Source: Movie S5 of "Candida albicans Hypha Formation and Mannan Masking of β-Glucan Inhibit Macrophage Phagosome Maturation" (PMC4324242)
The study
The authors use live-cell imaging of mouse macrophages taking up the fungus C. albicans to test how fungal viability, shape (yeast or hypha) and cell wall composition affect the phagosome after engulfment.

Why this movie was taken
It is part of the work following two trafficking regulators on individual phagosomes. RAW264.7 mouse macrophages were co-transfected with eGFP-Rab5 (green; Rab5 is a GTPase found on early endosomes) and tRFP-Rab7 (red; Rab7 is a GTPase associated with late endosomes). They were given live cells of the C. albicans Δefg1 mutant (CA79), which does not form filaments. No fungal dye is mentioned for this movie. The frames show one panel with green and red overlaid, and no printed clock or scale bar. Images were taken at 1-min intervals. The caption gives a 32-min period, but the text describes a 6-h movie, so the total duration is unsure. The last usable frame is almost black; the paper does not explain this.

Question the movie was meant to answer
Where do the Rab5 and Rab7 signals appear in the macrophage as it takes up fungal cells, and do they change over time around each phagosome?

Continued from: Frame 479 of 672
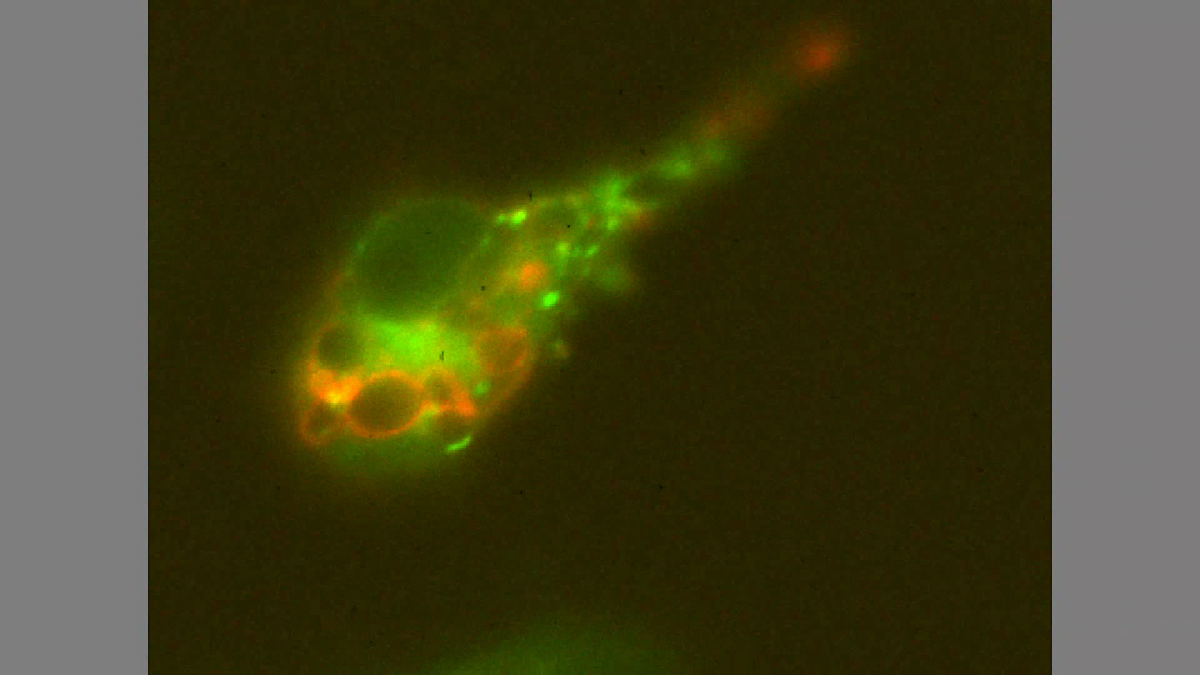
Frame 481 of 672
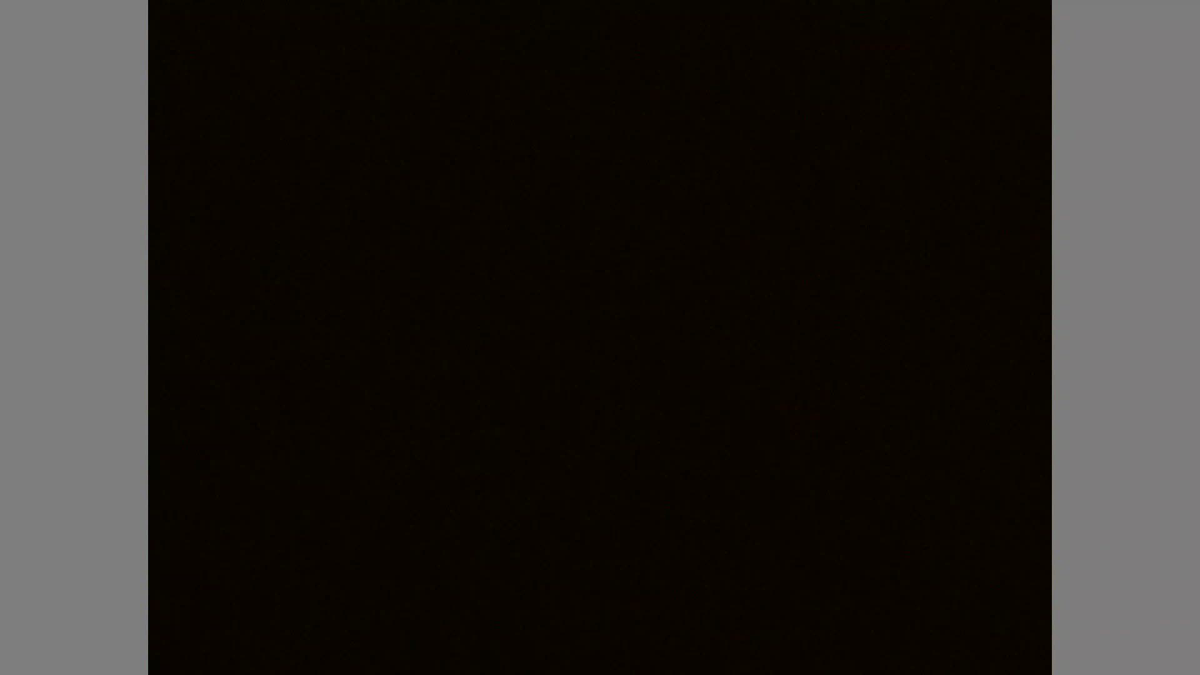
The macrophage shows no interpretable response here, because Rab5, Rab7, the background and the neighbouring cell's faint glow all vanish together between one frame and the next. Lysis of the macrophage, expulsion of its compartments or release of the Rabs from membranes would leave the background and the neighbour visible, and bleaching would not normally erase everything in one step. Lost illumination or exposure is the likelier cause, though the paper gives none, so this is not evidence of Rab loss or cell death.

The system's last readable state therefore stands. The older compartment still had a continuous Rab7 rim without a Rab5 coat, smaller Rab7-edged vacuoles lay around it, and Rab5 endosomes crowded the base of the extended process. That supports stable late identity on the older compartment up to this point. Whether it holds a yeast, and whether the mixed body at its wall finished converting or merging, remains unresolved.

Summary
The macrophage sorts internal membranes into early, Rab5-bearing and late, Rab7-bearing compartments, and probable yeast phagosomes pass from the first toward the second. I give times as movie frames. Frames 1–479 hold 200 distinct images, which is about 200 minutes at the stated 1-minute interval or about 10 seconds per image if the caption's 32 minutes is right.

A rounded compartment already carried a partial Rab7 rim at frame 1 and kept late identity until 479; its rim became thicker and more continuous in the second half. A yeast-sized body gained a Rab5 ring by 55, no longer evident by 65. A second, two-lobed body gained a Rab5 ring at 105, was drawn in beside the nucleus, lost the ring by about 121, and carried a Rab7-rich rim by 147. A row of three was coated with Rab5 from 157 to 167 and lost it unevenly by 199. The row left view by 241 as the process withdrew, and similar compartments were in view again by 297. Rab5-outlined elongated bodies appeared at 385 and, joined in a pair, at 413–425. Late endosomes repeatedly gathered at internal compartments. Frame 481 lost cell and background together, and the file stays black after it.

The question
The movie answers this well for one compartment and partly for others. Rab5 appears on small endosomes and as transient rings on bodies at the cell edge (55–57, 105–117, 157–185, 385–425). Rab7 appears on clustered late endosomes and on rims of compartments deeper in the cell. On the second body, the rim went from about 2.6 times as much Rab5 as Rab7 signal (105) to slightly less Rab5 than Rab7 (147), while the whole-cell balance stayed near 1.1. That is a handover on one compartment, followed from image to image. The Rab5 ring lasted about 6 images, and the Rab7 rim was clear about 17 images after the ring appeared. In other RAW264.7 cells, Rab5 left live-C. albicans phagosomes after about 3 min and Rab7 arrived at around 25 min (PMC4363425), so one image per minute fits better than one per 10 seconds. The fungus is unlabelled, so yeast identity rests on shape: a budding pair, and joined round and elongated bodies like the Δefg1 chains visible outside cells in Movie S8. The handover was not followed to completion on the other bodies.

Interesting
1. Late endosomes press against compartments without visibly merging (151–153), and one crescent later detaches (395–421). Docking may be separable from fusion, or exchange may be brief. I am moderately sure of contact and unsure about fusion. Preloaded fluorescent dextran, imaged in three dimensions, would show whether contents transfer.

2. Neighbouring bodies in one row gain Rab5 in order, outward, but lose it out of order, the middle one first (157–199). Each may keep its own maturation clock, or passing endosomes may blur the picture. I am fairly sure of the order of gain and moderately sure of the order of loss. Labelled yeast plus a PI3P reporter would show whether each cell sits in its own compartment.

3. Mixed Rab5/Rab7 bodies do not convert once and for all. One becomes Rab7-rich by 127 but regains Rab5 signal at 131–143, and another beside the older compartment is still mixed at 479. Early and late endosomes may touch and part repeatedly, or Rab overexpression may stall exchange. I am moderately sure of the reversal, but not that a single organelle is involved. Endogenously tagged, photoactivated Rab5 would test this.

